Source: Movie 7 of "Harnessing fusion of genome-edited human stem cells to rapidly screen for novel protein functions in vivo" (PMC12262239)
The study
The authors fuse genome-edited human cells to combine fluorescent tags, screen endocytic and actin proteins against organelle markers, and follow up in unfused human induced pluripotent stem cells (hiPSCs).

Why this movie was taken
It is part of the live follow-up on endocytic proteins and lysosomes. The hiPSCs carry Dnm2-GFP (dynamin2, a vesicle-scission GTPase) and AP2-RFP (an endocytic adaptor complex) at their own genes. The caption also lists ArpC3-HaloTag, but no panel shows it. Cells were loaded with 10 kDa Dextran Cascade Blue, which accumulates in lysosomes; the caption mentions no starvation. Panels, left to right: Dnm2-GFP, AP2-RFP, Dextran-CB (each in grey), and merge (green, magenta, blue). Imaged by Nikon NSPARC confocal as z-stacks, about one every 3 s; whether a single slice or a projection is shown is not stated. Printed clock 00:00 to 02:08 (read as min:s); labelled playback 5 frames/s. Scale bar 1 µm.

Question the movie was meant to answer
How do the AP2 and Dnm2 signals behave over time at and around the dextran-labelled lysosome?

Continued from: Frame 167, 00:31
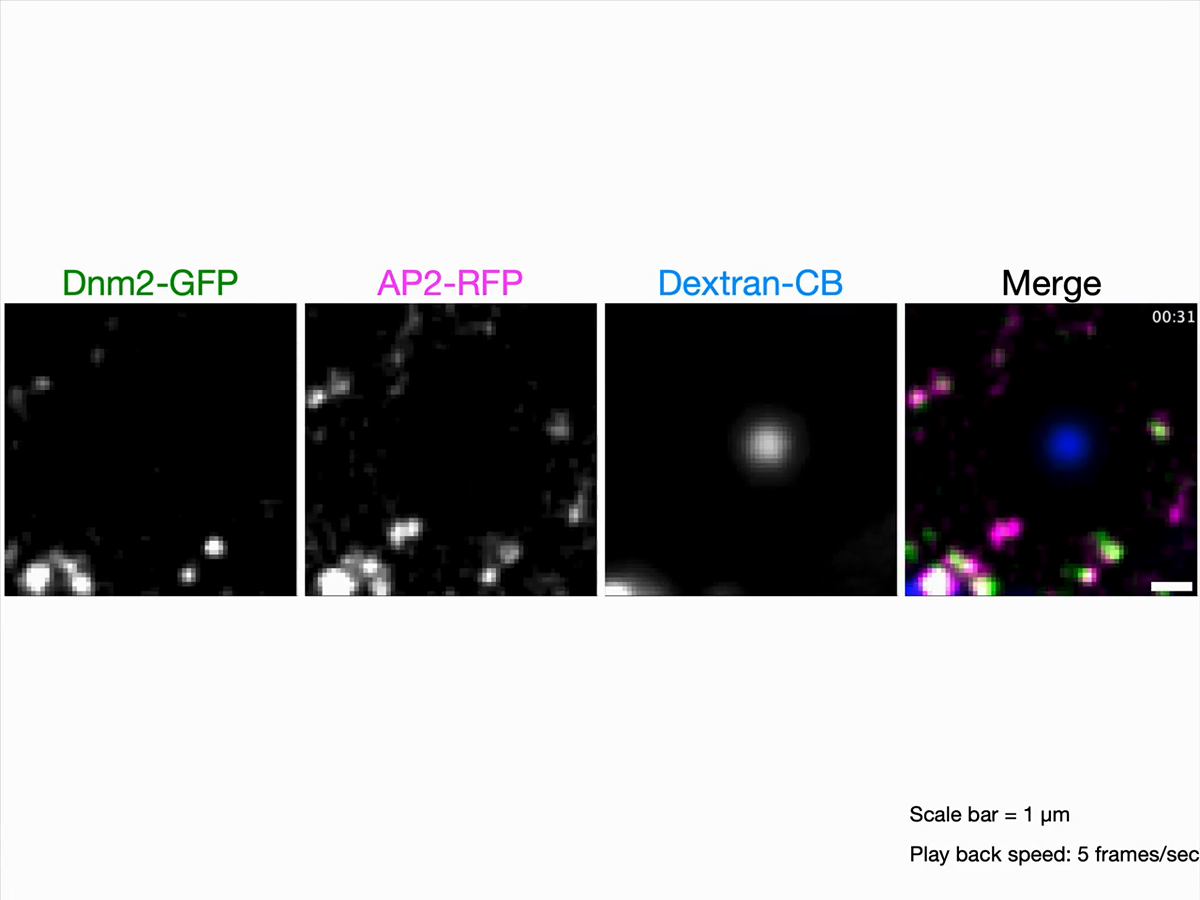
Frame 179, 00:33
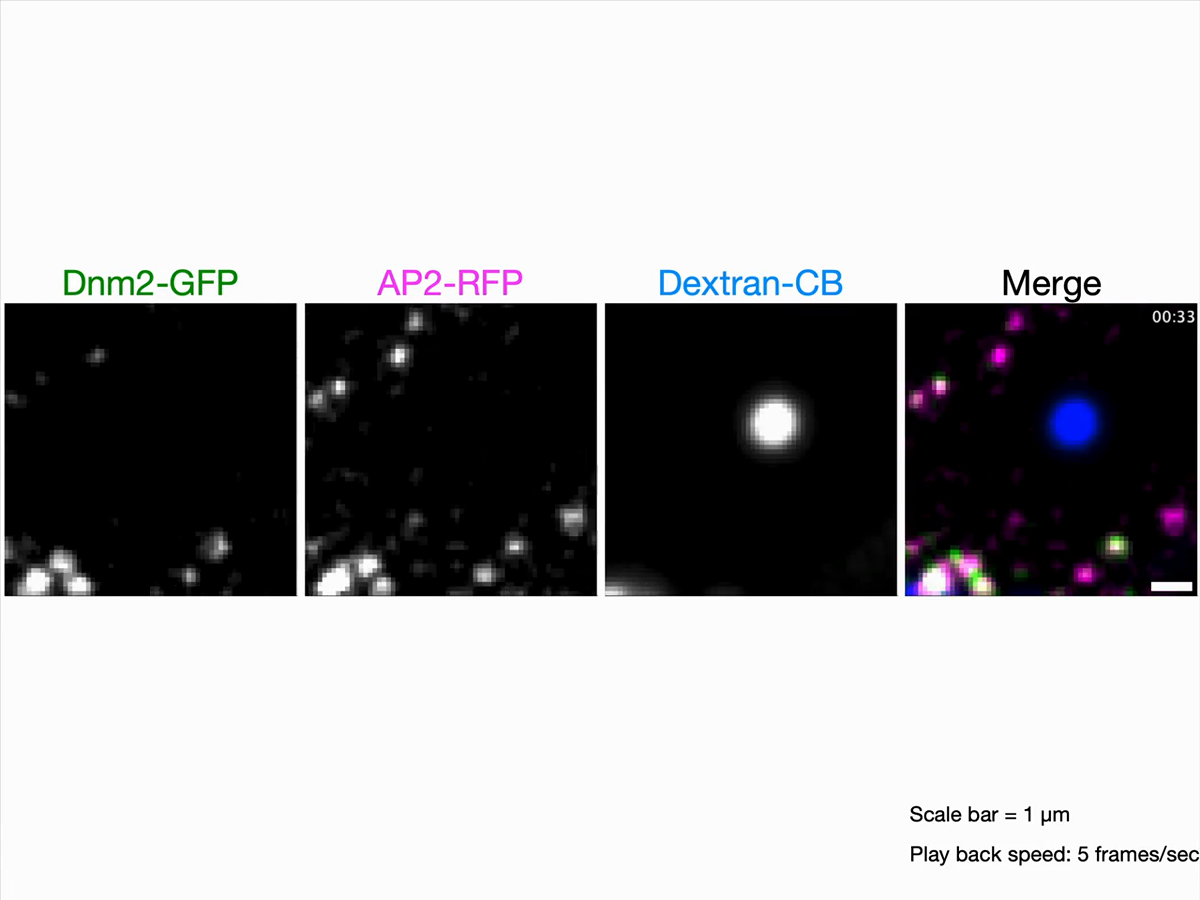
The lysosome slows but keeps moving, still without a detectable AP2 or Dnm2 coat. It covers about 0.6 µm in two short steps of roughly 0.3 µm, heading away from the crowded puncta, so a motor-driven run may be winding down, though drift could now account for steps this small. Its dextran brightens strongly while it stays round. With no visible fusion partner, the lysosome probably moved closer to the focal plane rather than gaining cargo.

The strong AP2 punctum that had stretched into two lobes shrinks to one spot, then nearly fades, and its weak Dnm2 goes too. An unproductive coat falling apart would look like this, but so would a carrier leaving focus; scission is not supported. The AP2/Dnm2 punctum across the field vanishes between 00:31 and 00:32, too brief an appearance to suggest a stably held coated pit.

Meanwhile, about 3.4 µm from the lysosome, an AP2 spot gains Dnm2, which nearly doubles by 00:33 as AP2 also brightens. That fits dynamin joining a late coat, although a focus change could lift both. Other faint AP2 nearby sharpens into two compact spots, including the site I followed from 00:05.

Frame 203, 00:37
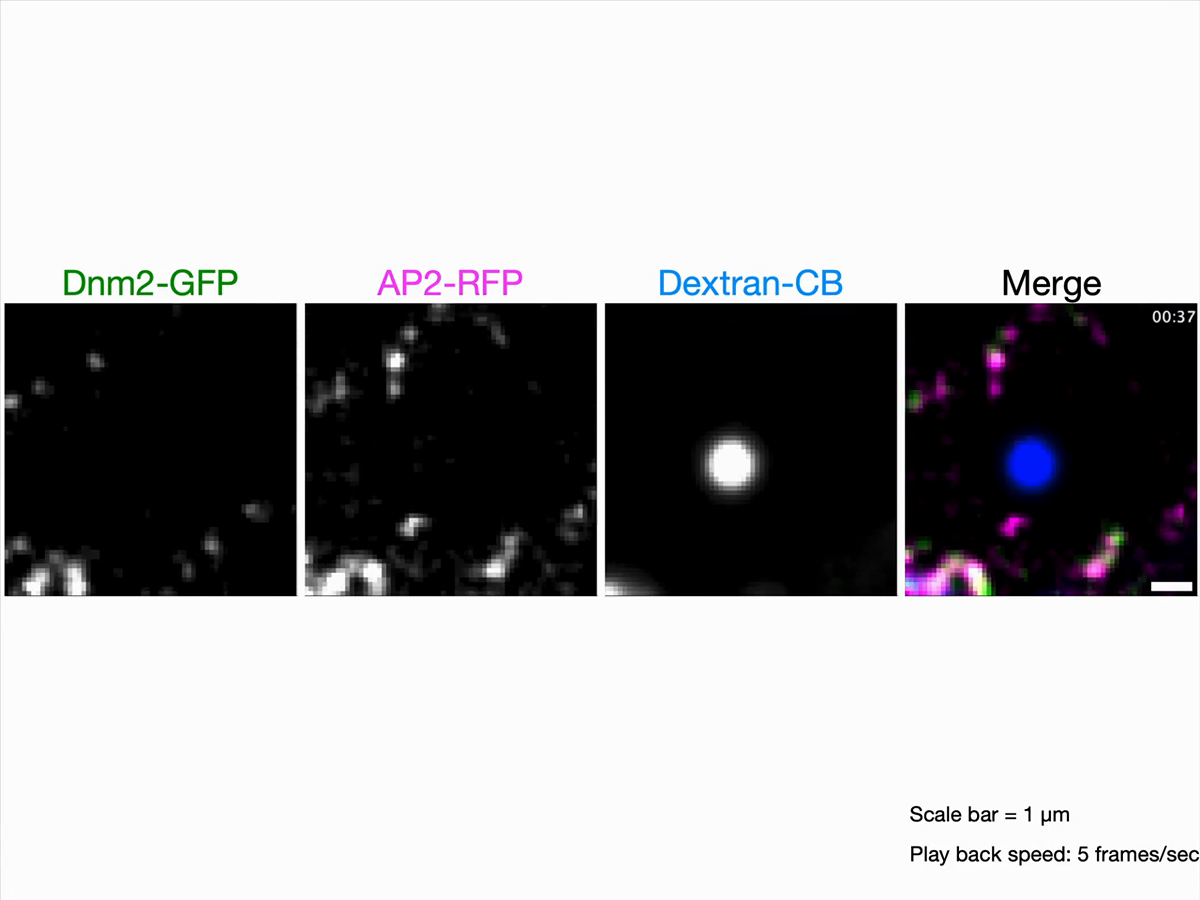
The lysosome reverses course and makes another fast run without acquiring a visible AP2 or Dnm2 coat. After nearly stalling until 00:35, it moves about 0.5 µm, then roughly 1 µm in the last second, back toward the crowded puncta. A stall followed by a run the other way fits opposing microtubule motors, such as dynein and kinesin, trading control, as both can act on lysosomes in other cells [PMC9452499], though this movie labels neither. The lysosome stays bright and round, so nothing suggests budding or scission.

Ahead of it, an AP2 spot without clear Dnm2 fades and returns. It ends about 1.5 µm from the lysosome's centre, beyond contact, and its recovery argues that such fading need not mean coat disassembly.

About 3 µm away, two AP2/Dnm2 puncta become linked by an elongated signal, with Dnm2 strongest toward one end. They could be converging carriers, a short tubule or neighbouring coats blurring together. In the crowded zone, both proteins form a lasting arch, probably closely spaced coated sites along curved membrane.

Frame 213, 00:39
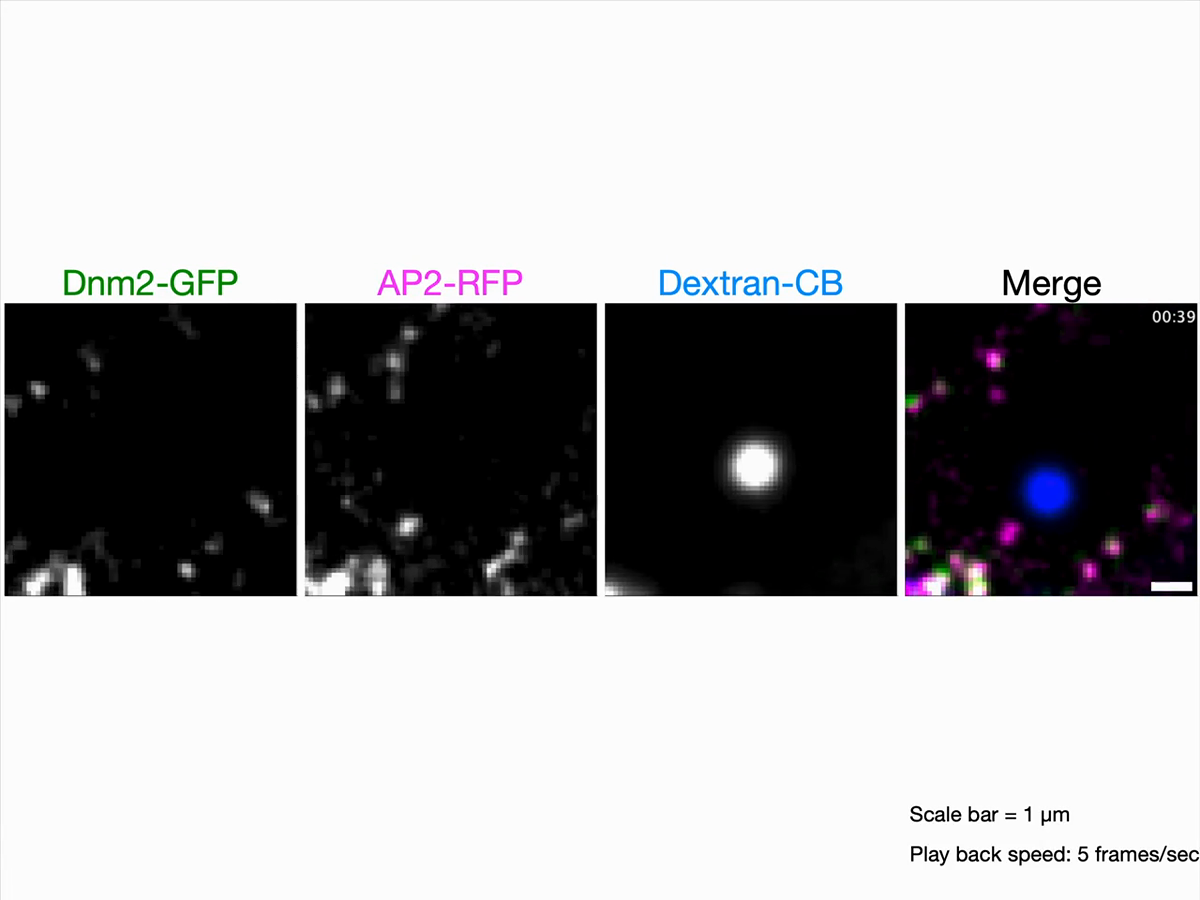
The lysosome keeps moving but turns sharply, with no AP2 or Dnm2 coat evident on it. It steps about 0.6 µm sideways by 00:38, then a similar distance almost at right angles by 00:39, toward the band of AP2 and Dnm2 puncta. Such a bend fits switching between microtubule tracks or opposing motors pulling through different contacts, though jostling could contribute. The lysosome stays bright and round, with no tubule. The nearest AP2 spot remains about 1.4 µm from its centre, still short of contact.

The elongated AP2/Dnm2 signal I described at 00:37 persists through 00:38, with Dnm2 now strongest at its other end, then resolves into two puncta. Dynamin cutting a short tubule could do this, but the ends barely separate, so neighbouring coats with fluctuating signals are at least as likely. In the crowded zone, the arch breaks into separate patches, so calling it lasting was premature.

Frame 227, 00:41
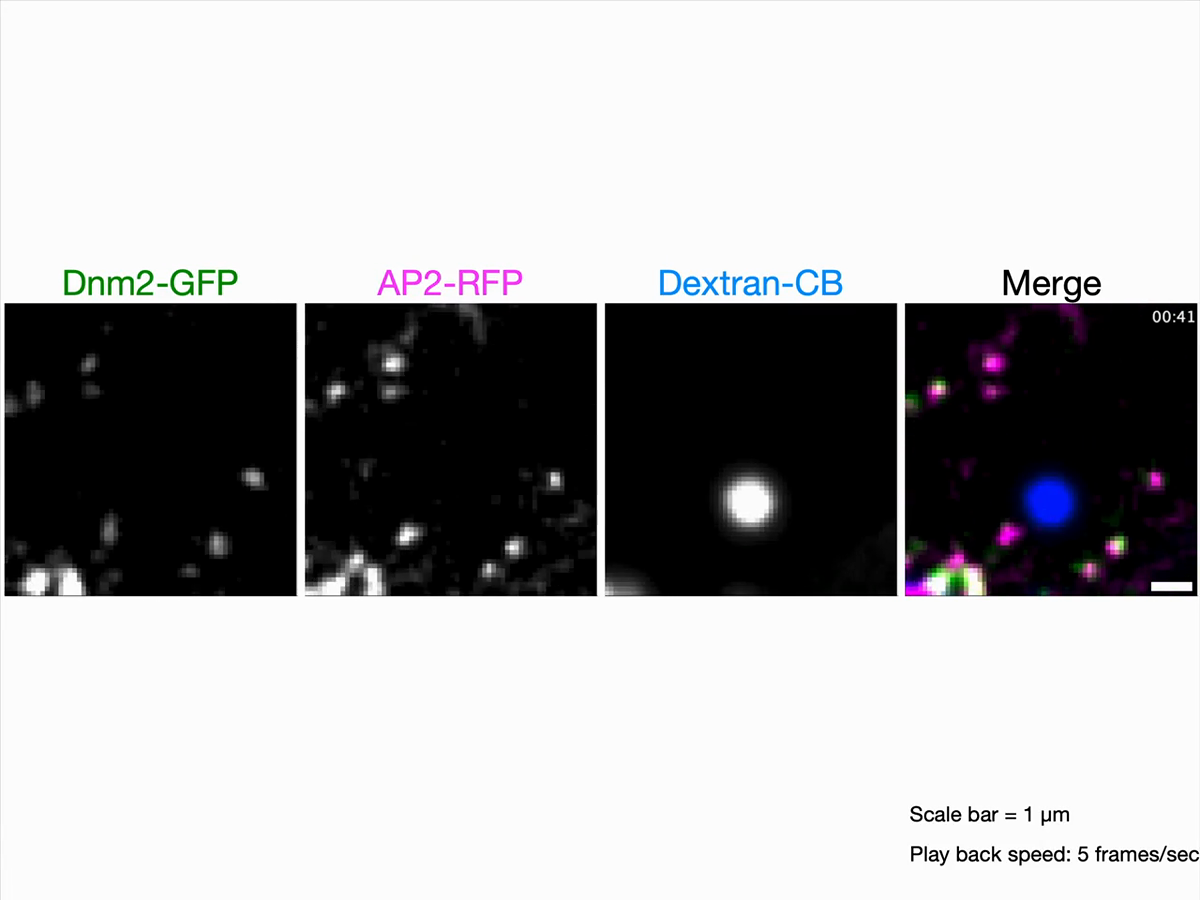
The lysosome's run has ended: over about 2 s it shifts only about 0.2 µm while staying bright and round. A sudden slowdown after fast, turning movement fits motors detaching or opposing motors stalling, or a tether holding the organelle. The strong AP2 punctum remains about 1.2 µm from its centre, too far to count as the anchor. A trace of AP2 touches the lysosome's edge at 00:40 but is gone by 00:41, and Dnm2 does not join it, so even a paused lysosome gathers no lasting coat.

The pair I followed as a possible cut tubule stays about 0.8 µm apart, while Dnm2 dominance flips from one punctum to the other. This favours neighbouring coats with fluctuating dynamin over scission. Farther out, an AP2/Dnm2 structure appears to move about 0.8 µm, looking Dnm2-rich only at 00:40. It may be one mobile carrier or successive puncta, and motion between channel exposures could create that brief imbalance.

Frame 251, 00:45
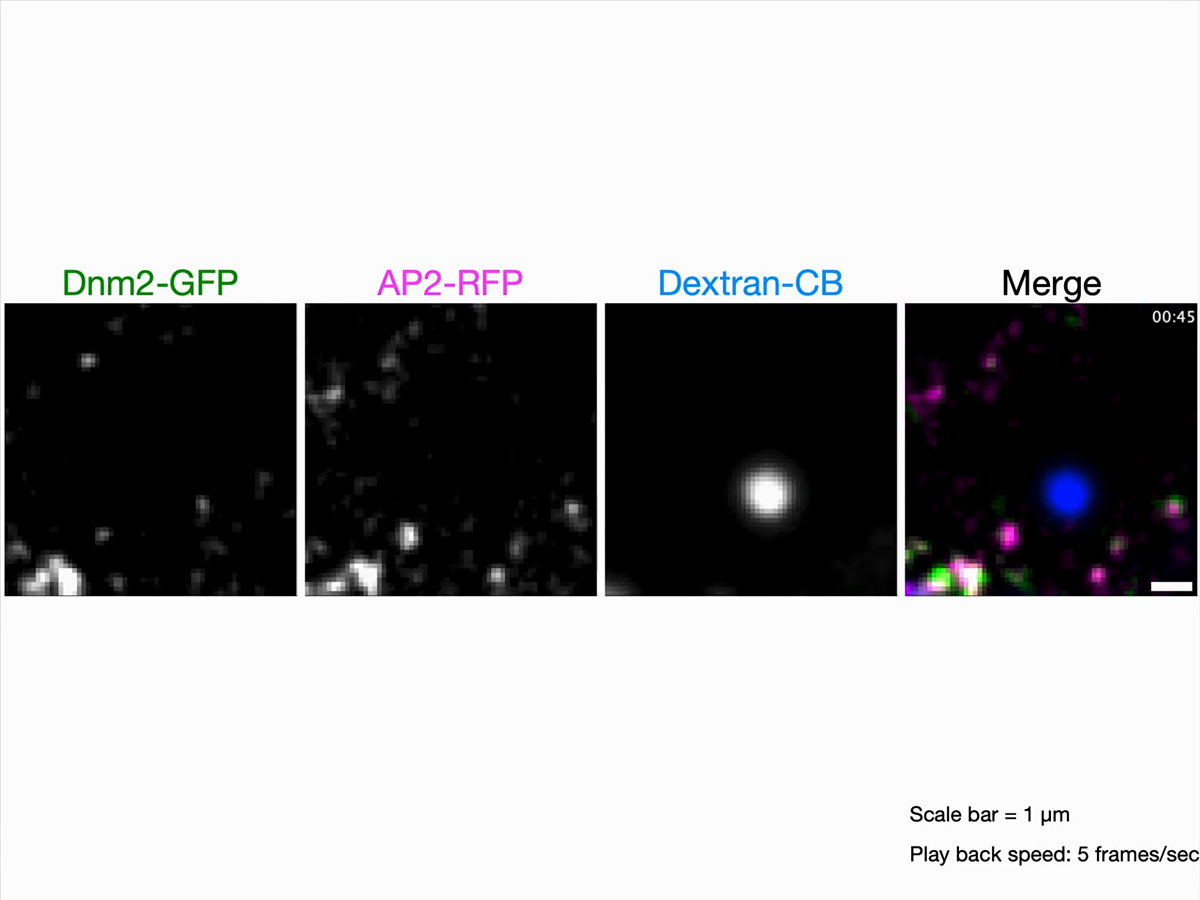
The lysosome rests, makes one short step and rests again, still without a visible AP2 or Dnm2 coat. It stays within about 0.1 µm until 00:43, then shifts roughly 0.4 µm by 00:44, away from the crowded puncta. A brief motor pull or a tether letting go would fit, but so would jostling. It remains bright and round, with no tubule; any AP2 over it is barely above background.

The strong AP2 punctum stays where it was, so the gap to the lysosome's centre widens to about 1.7 µm. That confirms the two are not attached. Dnm2 now joins this punctum: almost absent there from 00:32 to 00:40 while AP2 came and went, it becomes clear at 00:42, peaks at 00:44 and is still present at 00:45. AP2 stays bright throughout, so this looks like a coated pit recruiting dynamin, although the site also carried brief, weak Dnm2 near 00:27 and 00:31.

Farther away, the punctum first seen at 00:05 loses AP2 just as its Dnm2 peaks at 00:44, and both are weak at 00:45. Late uncoating is possible, but many AP2 spots dim together, so focus or signal fluctuation is likelier.

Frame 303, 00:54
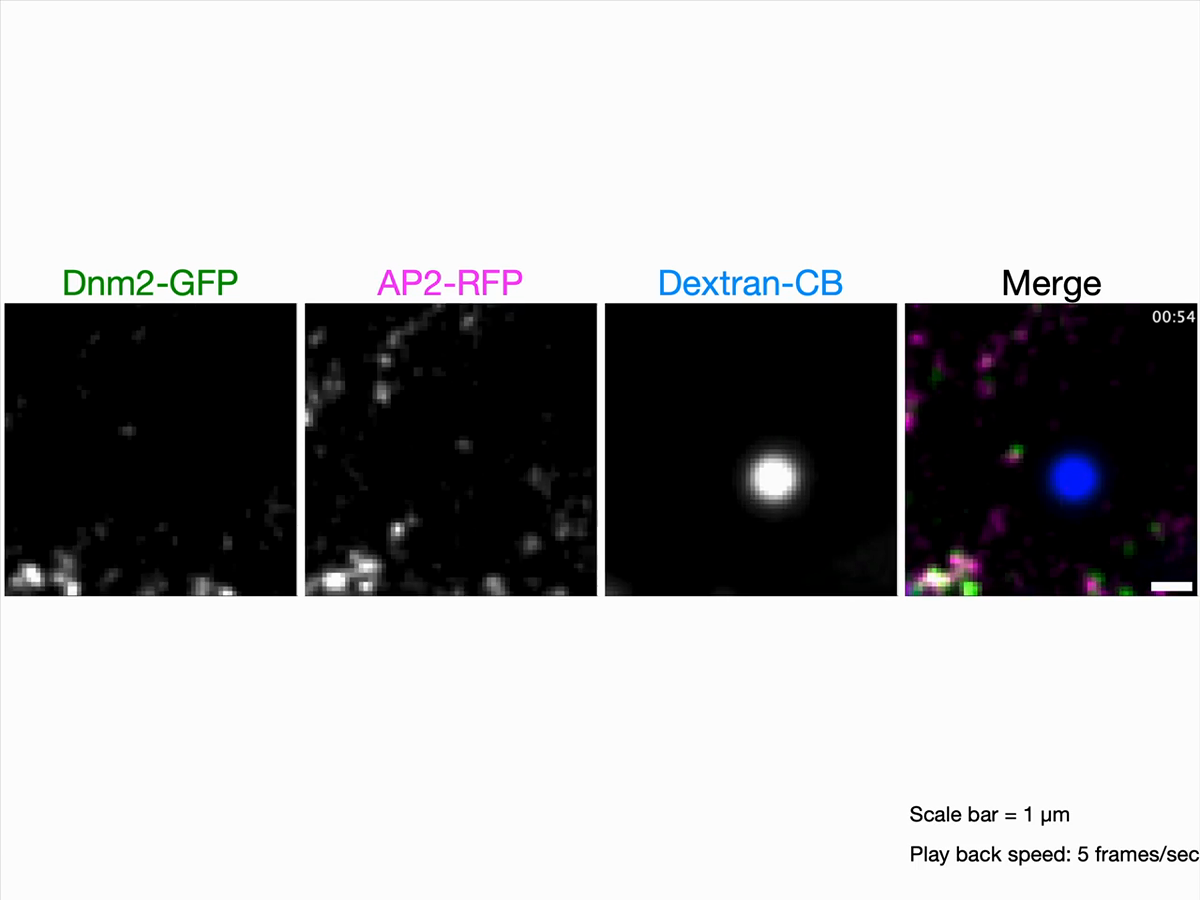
A small structure carrying both AP2 and Dnm2 now stays at the lysosome's rim for about 4 to 5 s, the first time Dnm2 clearly comes with AP2 there. It touches the rim at 00:46, sits just beyond it at 00:47 and overlaps it at 00:48. At 00:49 AP2 brightens while Dnm2 is faint, and by 00:50 both are weak. Because both proteins are present when it first reaches view and it shifts along the rim, a docking or passing endocytic carrier is likelier than a coat assembling from AP2 first, but its origin is not seen.

Fainter AP2 appears over the lysosome at 00:51 and on its opposite side at 00:52. At 00:53 an AP2/Dnm2 punctum lies just outside the lysosome, about 1 µm from its centre, and it moves out to about 1.5 µm by 00:54. One carrier could have crossed above or below the organelle and left, though separate puncta would look similar.

The lysosome itself stays round and drifts only about 0.3 µm. Its dextran dims from 00:47 to 00:51 but fully recovers, and no tubule or daughter appears, so focus change is likelier than scission or cargo release.

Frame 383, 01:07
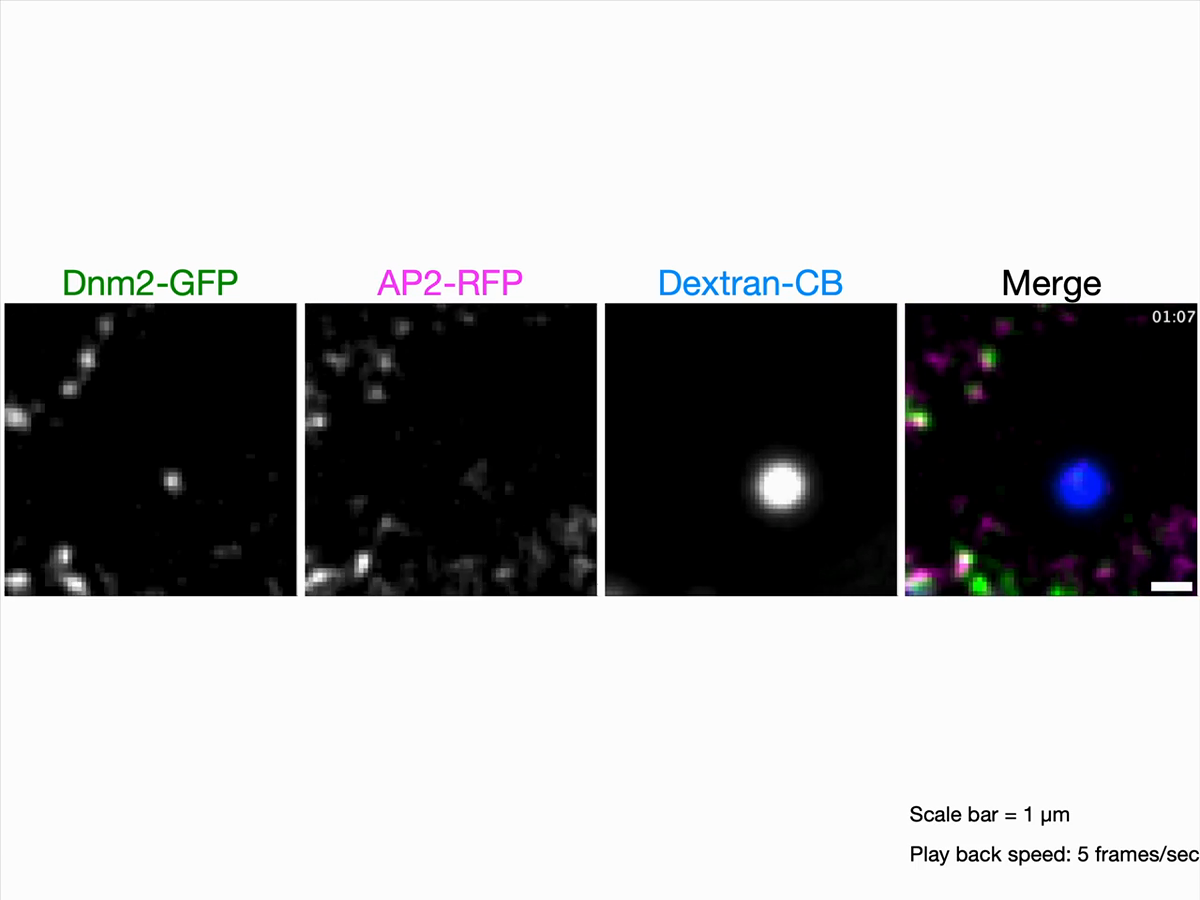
The lysosome stays nearly still, drifting only about 0.3 µm, and AP2 now comes and goes over it before a first trace of Dnm2. Faint AP2 lies over the lysosome from 00:57 to 01:00, fades, and returns at 01:06. At 01:07 weak, diffuse Dnm2 joins it about 0.2 µm from the lysosome's projected centre. That hints at AP2 arriving an image or so before Dnm2, but the earlier AP2 came and went without Dnm2, and both signals are near background. A site starting to assemble on the lysosome would fit, as would a carrier coming into focus above or below it. The lysosome stays bright and round without a tubule, so scission is not shown.

Farther away, Dnm2 strengthens in a row of AP2-bearing puncta. A Dnm2-rich punctum appears near the row at 01:01, stands at its end with AP2 at 01:03 and 01:04, then moves about 1.6 µm away by 01:07, more like a mobile carrier than a fixed coated pit. Its AP2 varies, from nearly absent at 01:01 to clear again at 01:07, so it keeps some adaptor as it travels.

